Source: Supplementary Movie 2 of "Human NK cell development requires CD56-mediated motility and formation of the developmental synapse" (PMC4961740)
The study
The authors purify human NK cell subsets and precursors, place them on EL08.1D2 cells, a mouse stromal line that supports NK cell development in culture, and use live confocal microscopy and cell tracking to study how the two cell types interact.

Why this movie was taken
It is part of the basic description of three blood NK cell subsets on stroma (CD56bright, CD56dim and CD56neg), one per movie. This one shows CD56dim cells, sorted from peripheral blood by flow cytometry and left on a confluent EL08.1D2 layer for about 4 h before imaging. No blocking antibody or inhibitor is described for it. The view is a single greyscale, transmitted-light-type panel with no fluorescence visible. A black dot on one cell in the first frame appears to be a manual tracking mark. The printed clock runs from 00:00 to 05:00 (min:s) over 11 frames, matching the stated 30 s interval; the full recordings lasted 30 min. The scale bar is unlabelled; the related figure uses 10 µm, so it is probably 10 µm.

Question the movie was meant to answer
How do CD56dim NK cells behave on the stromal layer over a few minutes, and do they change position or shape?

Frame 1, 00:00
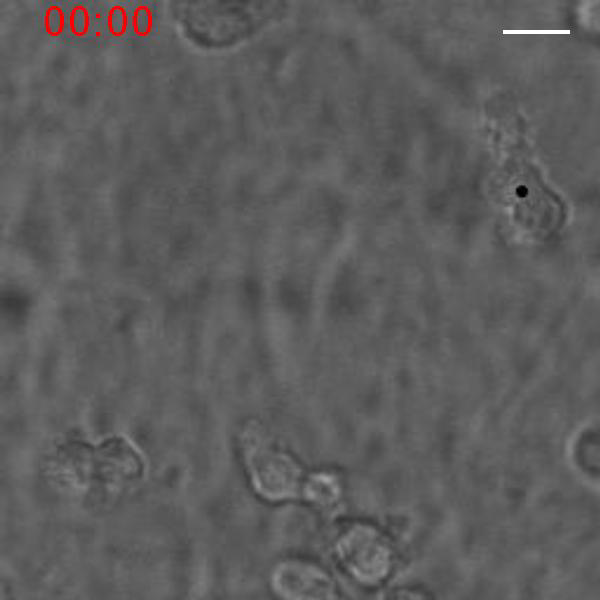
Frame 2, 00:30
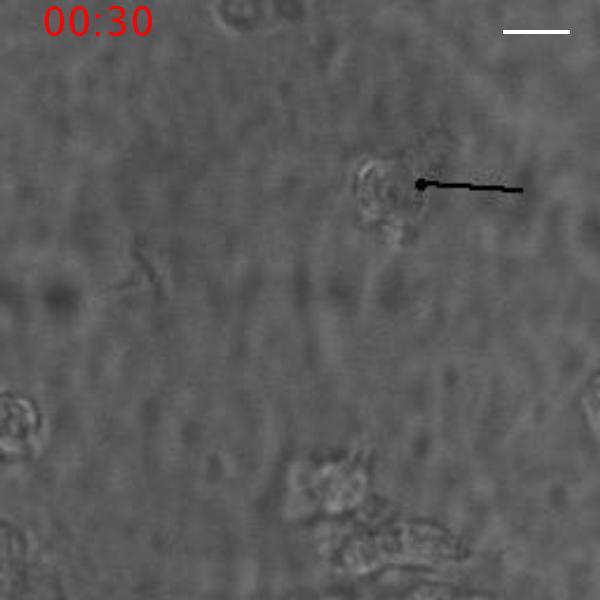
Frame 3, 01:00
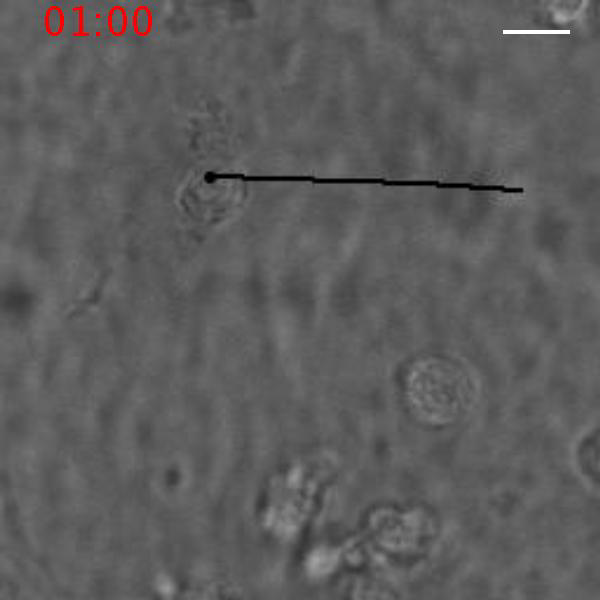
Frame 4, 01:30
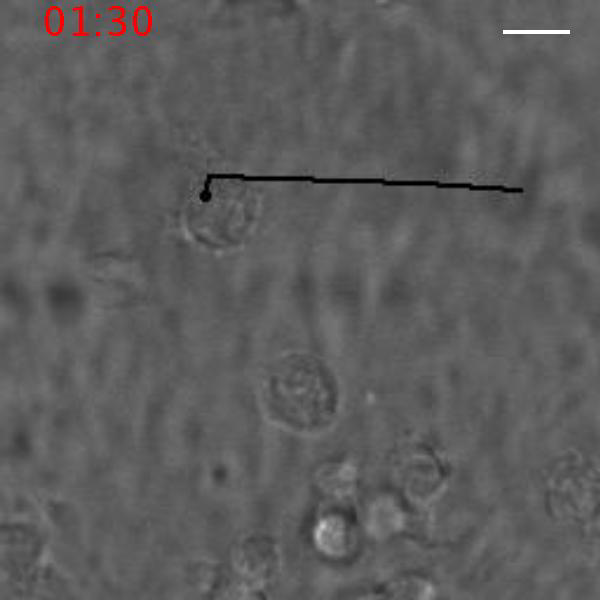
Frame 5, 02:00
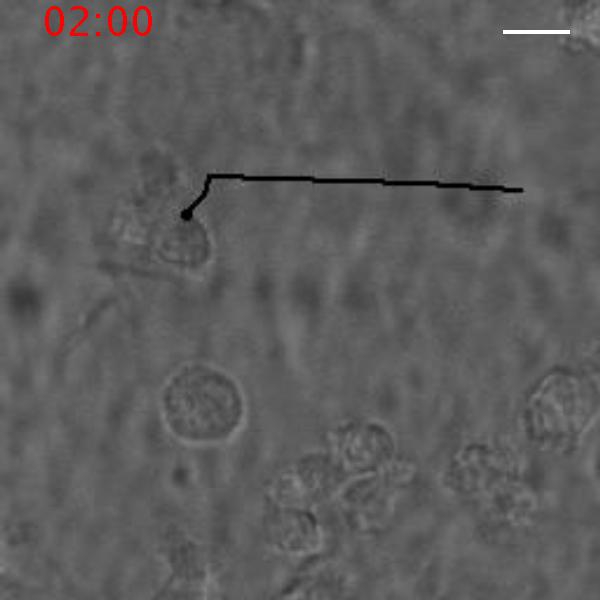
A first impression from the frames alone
Most isolated CD56dim cells drift toward the same side, while cells already in contact stay put. Seen: judged against the stromal texture, the tracked cell, the bilobed cell that leaves after 00:00, the round cell and at least two cells entering at the opposite edge all have net displacement toward the tracked cell's exit side. The knobbed cell and its neighbour follow the same way, more slowly, from 02:30. The exception is the touching lower cluster, which keeps roughly the same stromal position until 02:00. The notes called paths diverging from single intervals, but net paths over several intervals agree. Inference: this could be a shared guidance cue, collective response to stromal polarity, or residual fluid flow or tilt that adherent, touching cells resist. The faint stromal streaks run across this direction, so simple contact guidance along them does not explain it. Random walks of so few cells could also align by chance, and several identities are uncertain.

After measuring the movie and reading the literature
Cells in one short clip drift left
In this single 11-frame clip all seven separate CD56dim NK cells that could be followed end up further left, but the cause is untested and the paper's pooled tracking found no preferred direction.

What cannot be settled comes first: no beads, fixed cells, second CD56dim field or full recording is available, so the cause is untested and every count below comes from one clip.

Within it, all seven separate cells I could follow end further left, within 12 degrees of one another, and 32 of 34 hand-linked steps go left. This is after correcting two picture jumps of about 45 px in frames 2 and 4, which reverse and cannot create net drift. Linking the same hand marks automatically weakens but keeps the bias: 30 steps left to 9 right at the strictest cap, 46 to 13 at the loosest, permutation p 0.0025-0.0135. Keeping only steps that begin well inside the field leaves it (p 0.002-0.029), which counts against my first idea that edge entry explains it.

Other results count against the drift. Frames 1-5 are balanced under an 80 px cap, 8 to 6. An identity-free test is weak, and the round cell nearly stalls from frame 6 to 10, once moving right while others go left. The two longest paths rely on jumps larger than the spacing between cells.

The contact claim is half right. Steps of touching cells show no significant heading while isolated ones do, and the difference is significant at two of three link caps. Yet touching cells move almost as far per frame at the stricter caps; they do not stay put. Crowding also makes mislinks likelier, which would blur direction by itself.

The authors report persistent, non-directed CD56dim movement, and the ten tracks in Fig. 1b end on all sides; Fig. 2b shows CD56dim cells rarely arrest. I therefore lean, at 40%, to persistent cells agreeing by chance in one field. Passive transport is close behind at 30%: the round cell arrives at an apparent 57 um/min and then slows, against a paper mean of 1.6. Work on T cells warns that flow and short observation can imitate directed migration. A stromal cue is possible, as this stroma makes CXCL12, but no gradient is shown.

Scale needs caution. By its clock and bar the tracked cell travels 85 um at about 19 um/min, outside Fig. 1c, while Fig. 1a captions a frame of this clip as 0 to 30 min, with a relatively longer bar. Whether clock, bar or cell is exceptional, I cannot decide.

The four other movies opened hold too few cells to compare.

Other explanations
1. Passive transport (residual convection, tilt, loosely attached cells carried or rolling). About 30%. FOR: isolated cells share a heading and touching cells do not clearly, as expected if clumps resist; the featureless round cell enters at an apparent 57 um/min then slows to 4-9; the tracked cell starts at 43-54, against a paper mean of 1.6+/-0.5 um/min. AGAINST: neighbours differ in step size and sometimes sign in one interval; touching cells still move; many cells are polarised; authors say floating cells were discarded. Test not available.

2. Shared biological cue (stromal polarity, CXCL12 or other gradient). About 12%. FOR: 7 of 7 net headings; EL08.1D2 makes CXCL12. AGAINST: no gradient imposed or shown; paper reports non-directed movement. Test not available.

3. Picture shift as cause of net drift. About 3%: jumps reverse, residual drift is 13 px or less and to the right. They do corrupt single steps and the drawn track.

4. Wrong identities, perhaps because the clip is sparser than its clock. About 15%. FOR: spacing 82 px against steps to 190 px; drawn track 85 um at about 19 um/min, far above Fig. 1c's top of about 2.8 (by eye); Fig. 1a shows movie frame 9 yet is captioned 0 to 30 min; 11 frames over 30 min would give about 2.8 um/min. The Fig. 1a bar is 0.19 of panel width, the movie bar 0.11. AGAINST: mislinking alone should not favour left, and step-wise shuffling keeps the bias significant. Clock error is inferred, not shown.

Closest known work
Nearest: PMC4961740 (source, opened): same clip and cells; persistent, non-directed CD56dim movement. Left as new: only that 7 followed cells of this one field share a heading, and that touching cells share it less clearly; cause untested.

PMC4334969 (opened at passages): T cells in lymph node; warns that global drift, including fluid flow, can falsely suggest directed migration and limited observation time can mimic direction. Same problem, different cells and 3D tissue.

PMC10079262 celltrackR (opened at passages): drift correction, tracking-error checks, Hotelling test. Method only.

PMC13564093 (opened at passages): CXCR4/CXCL12 and NK cells on EL08.1D2; speed, track length, arrest; no common heading in the passages read.

PMC3945532 (opened at passages), erratum PMC4170134 (listing only): resting human NK cells 1.6+/-0.6 um/min, little directed migration; microwells, no stroma.

PMC10651737 (opened at passages), PMC6527389 (listing only): T cells and other leukocytes migrate upstream under imposed flow on ICAM-1; no flow imposed here.

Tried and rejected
Registration with a +/-22 px window missed the jumps; redone. My earlier view that edge entry explains much of the bias was tested and came out against it: interior starts keep the bias. My earlier view that contact makes no difference was also too strong: two of three caps show one. Clock test by self-similarity: round and knobbed cells 0.24-0.66 at one frame; movie 3 cell 0.53-0.82 at 30 s and 0.37-0.62 at 3 min. Suggestive only: subsets differ, and static track overlay in the fixed windows inflates movie 1 and may inflate movie 3. Identity-free correlation: weak. Drift templates in other movies unreliable; only frame-to-frame shift quoted.

